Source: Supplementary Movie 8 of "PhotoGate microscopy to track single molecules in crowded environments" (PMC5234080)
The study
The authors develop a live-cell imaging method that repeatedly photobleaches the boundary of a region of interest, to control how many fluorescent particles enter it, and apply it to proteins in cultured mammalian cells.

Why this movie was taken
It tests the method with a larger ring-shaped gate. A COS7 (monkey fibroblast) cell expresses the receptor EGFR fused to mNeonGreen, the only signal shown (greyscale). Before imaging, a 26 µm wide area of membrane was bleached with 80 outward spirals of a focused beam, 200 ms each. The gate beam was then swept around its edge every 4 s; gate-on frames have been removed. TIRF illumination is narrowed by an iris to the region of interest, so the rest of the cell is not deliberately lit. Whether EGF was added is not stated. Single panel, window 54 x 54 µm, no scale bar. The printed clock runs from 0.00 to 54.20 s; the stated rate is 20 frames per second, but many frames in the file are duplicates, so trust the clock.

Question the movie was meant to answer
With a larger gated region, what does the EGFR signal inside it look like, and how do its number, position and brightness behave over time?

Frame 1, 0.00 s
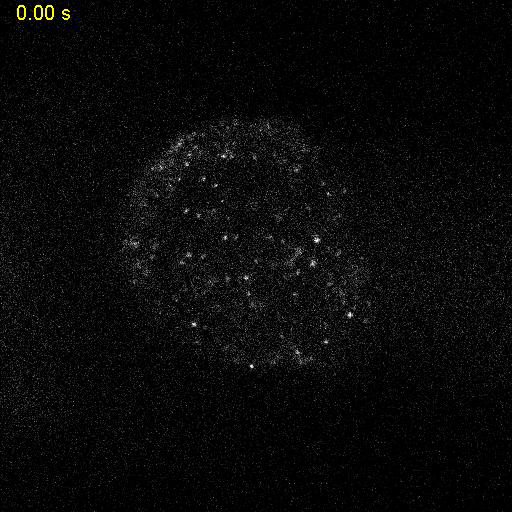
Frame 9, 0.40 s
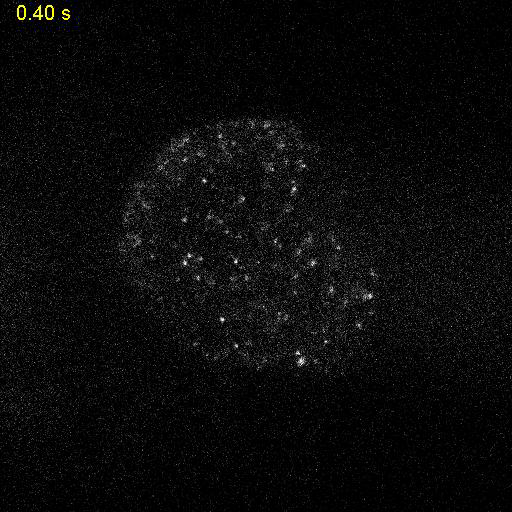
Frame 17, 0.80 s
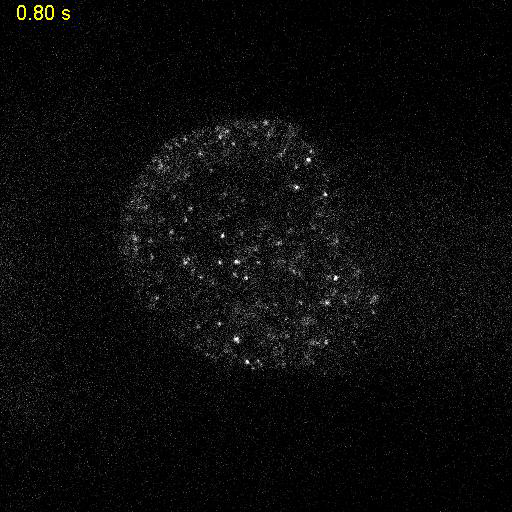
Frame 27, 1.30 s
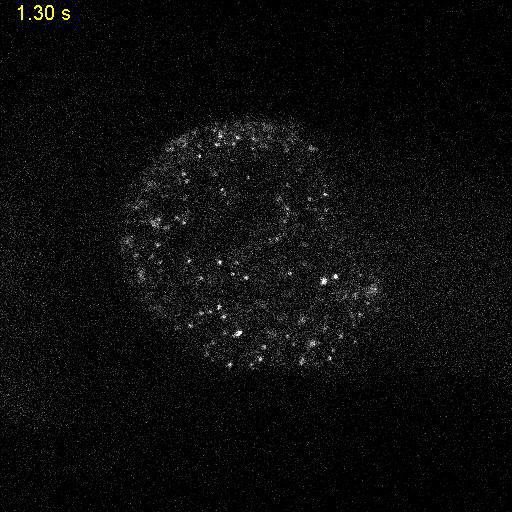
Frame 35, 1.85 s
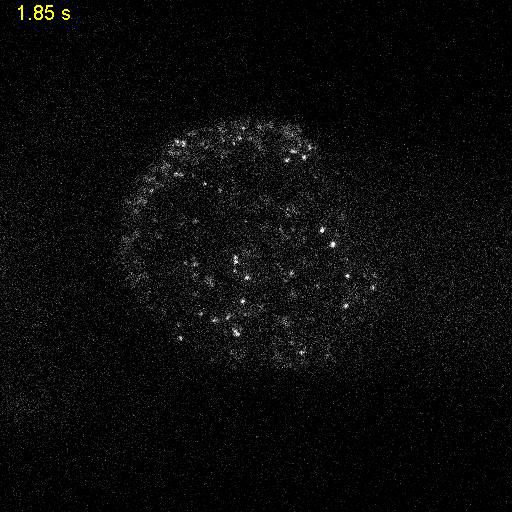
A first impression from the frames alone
One sub-micron membrane site is reoccupied by EGFR again and again for about 40 s. Seen: the kymograph shows short bright dashes at nearly the same position through most of the movie, with dark gaps between them. A broad, multi-spot episode falls around frames 455-500, and occupancy is sparser after about frame 765. Nearby membrane on the same line shows mostly isolated flashes. Known: coated pits, adhesions and actin-bounded domains can retain receptors. Inference: the site may outlast its individual receptors and recapture new ones, or a single anchored group may blink. The broad episode suggests several receptors were held together for a time.

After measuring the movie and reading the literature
Receptors repeatedly pause at a membrane hot spot
In one living cell, fluorescent EGF receptors appear and pause, usually for about half a second, at least ten times in the same half-micrometre patch of membrane, more often than chance predicts, although it is not proved that each pause is a different receptor.

The first reader saw a broken line in a kymograph and proposed that one membrane site is reoccupied by EGF receptors (EGFR). Two tests the claim needs cannot be run: a marker for the site, and mNeonGreen blinking measured on immobilised protein. A third went partly against it. A paused receptor that flickers can be counted as several visits, so I joined nearby fragments before shuffling. Joined across gaps of up to about 1.1 s, 12 dwells remain where 2.3 are expected, and none of 60 shuffled maps has as strong a site. Joined across 2.2 s, 10 remain and the excess is borderline (8% of nulls as high). A simulated movie of freely diffusing particles, the negative control, gives no such site.

So, in one cell, one patch is used more often than chance. It is the strongest of a few: five without joining, three at the 0.55 s and two at the 1.1 s setting. Dwells last a median 0.44 s, and their centres spread over roughly 0.3 by 0.2 um (s.d.), far more than fitting error. Contrary to the first reader, use does not drop after frame 765; the bright fraction is 13.3% on both sides of that point. The claim that several receptors were held together in frames 455-500 is not shown: the display clips, so brightness cannot count molecules, and the second spot usually stands apart.

Are the visitors different receptors? That is inferred, not seen. Only 2 of 13 dwells show an approach and 4 of 13 a departure, no different from dwells elsewhere. The argument rests on shifting positions, occasional side-by-side spots and a span of 49 s against about 10 s of mean tracking for one mNeonGreen. I put a lasting trap used by several receptors at about 65%, and one or a few anchored, flickering receptors at about 20%. The gate beam may end some dwells (4 of 16 near a gap, p 0.11) but cannot choose the place.

Similar sites survive joining in the other EGFR PhotoGate movie, but not in the sptPALM movie, so the behaviour is repeated in one of two.

The source paper reports pauses of 1.3-2.3 s in 3-7% of spots but, in what I read, does not map where they recur (Figs 1, 3, 4; Supp. Fig. 5). The nearest known work already describes sub-micrometre EGFR hot spots that gather several immobile receptors (PMC11701368), and brief immobile states linked to clathrin-coated pits (PMC4648588). What is left is a dwell-by-dwell view of one such patch. Verdict: a real hot spot, probably of a known kind, with modest interest.

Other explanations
1. One or a few anchored receptors blinking or dropping below threshold (about 20%). For: most dwells start and end in place (approach seen in 2 of 13, departure in 4 of 13); the excess is only borderline if gaps up to ~2.2 s are joined; three dwells share y=301, x=342-343 (frames 49-75, 155-177, 197-205). Against: position scatter of 0.28 by 0.17 um, 4 of 13 seen to leave, returns over 49 s. mNeonGreen off-times in this setup were not measured, and the literature search gave none.

2. Chance crossings or an edge effect (about 3%). Against: map-wide null, and the simulated free diffusion gives none. The simulation has no camera noise, dropouts or cell edge.

3. Gate-beam artefact (under 5%). Gate gaps recur about every 34 file frames. Four of 16 dwells end within 2 frames of a gap, about 2 expected, p 0.11; two start just after one. The gate may end dwells but cannot place them.

4. Local optics: closer membrane, ruffle or vesicle (about 10%). Off-frame background at the site exceeds its annulus by 2.4 grey levels, above the cell median of -0.1 but below the 90th percentile of 5.0, so a weak local structure cannot be excluded.

5. Display clipping or repeated frames: kept frames all differ. About 3 pixels clip per bright frame, so brightness cannot count receptors.

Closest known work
Nearest: PMC11701368 (opened at passages): single-molecule EGFR-HaloTag tracking in U-2 OS. Same: immobile EGFR tracks cluster in sub-micrometre "hot spots" that gather several receptors for a short time; clathrin-coated pits suggested. Differs: minute-scale maps after EGF with exchangeable dye. What is left as new here is only the dwell-by-dwell series at one patch over about 49 s.

PMC4648588 (opened at passages): EGFR in MCF-7 switches among free, confined and immobile states; the immobile state lasts about 1 s after EGF; receptors aggregate in clathrin-coated pits, ligand not required, and escape. Differs: has markers; no reused site in the passages read.

PMC10170156 (opened at passages): EGFR overlap with tetraspanin and clathrin domains, confinement of unliganded EGFR; an alternative identity for the patch.

PMC6906531 (search abstract only): high-density trapping regions from single-particle trajectories of other molecules.

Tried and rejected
- Support from Supp. Movie 9 (sptPALM): withdrawn, as its sites vanish once fragments are joined.
- Treating every track fragment as independent: replaced by joined units; the excess holds to ~1.1 s and is borderline at ~2.2 s.
- Visible arrival and departure as proof of different receptors: only 2 of 13 and 4 of 13, no different from the cell as a whole.
- Low detection threshold (14): dominated by dim persistent spots at (306,260) and (294,196).
- Raw null maxima: confounded by the dense rim, so standardised by local expectation.
- Brightness counting: rejected because of clipping.
- Gate timing as the cause of switching: p 0.11.
- Decline after frame 765: not found.
- mNeonGreen blinking literature: search gave nothing usable.
- Not testable here: marker identity, fixed-cell or immobilised-protein blinking control. Only every second file frame was available.

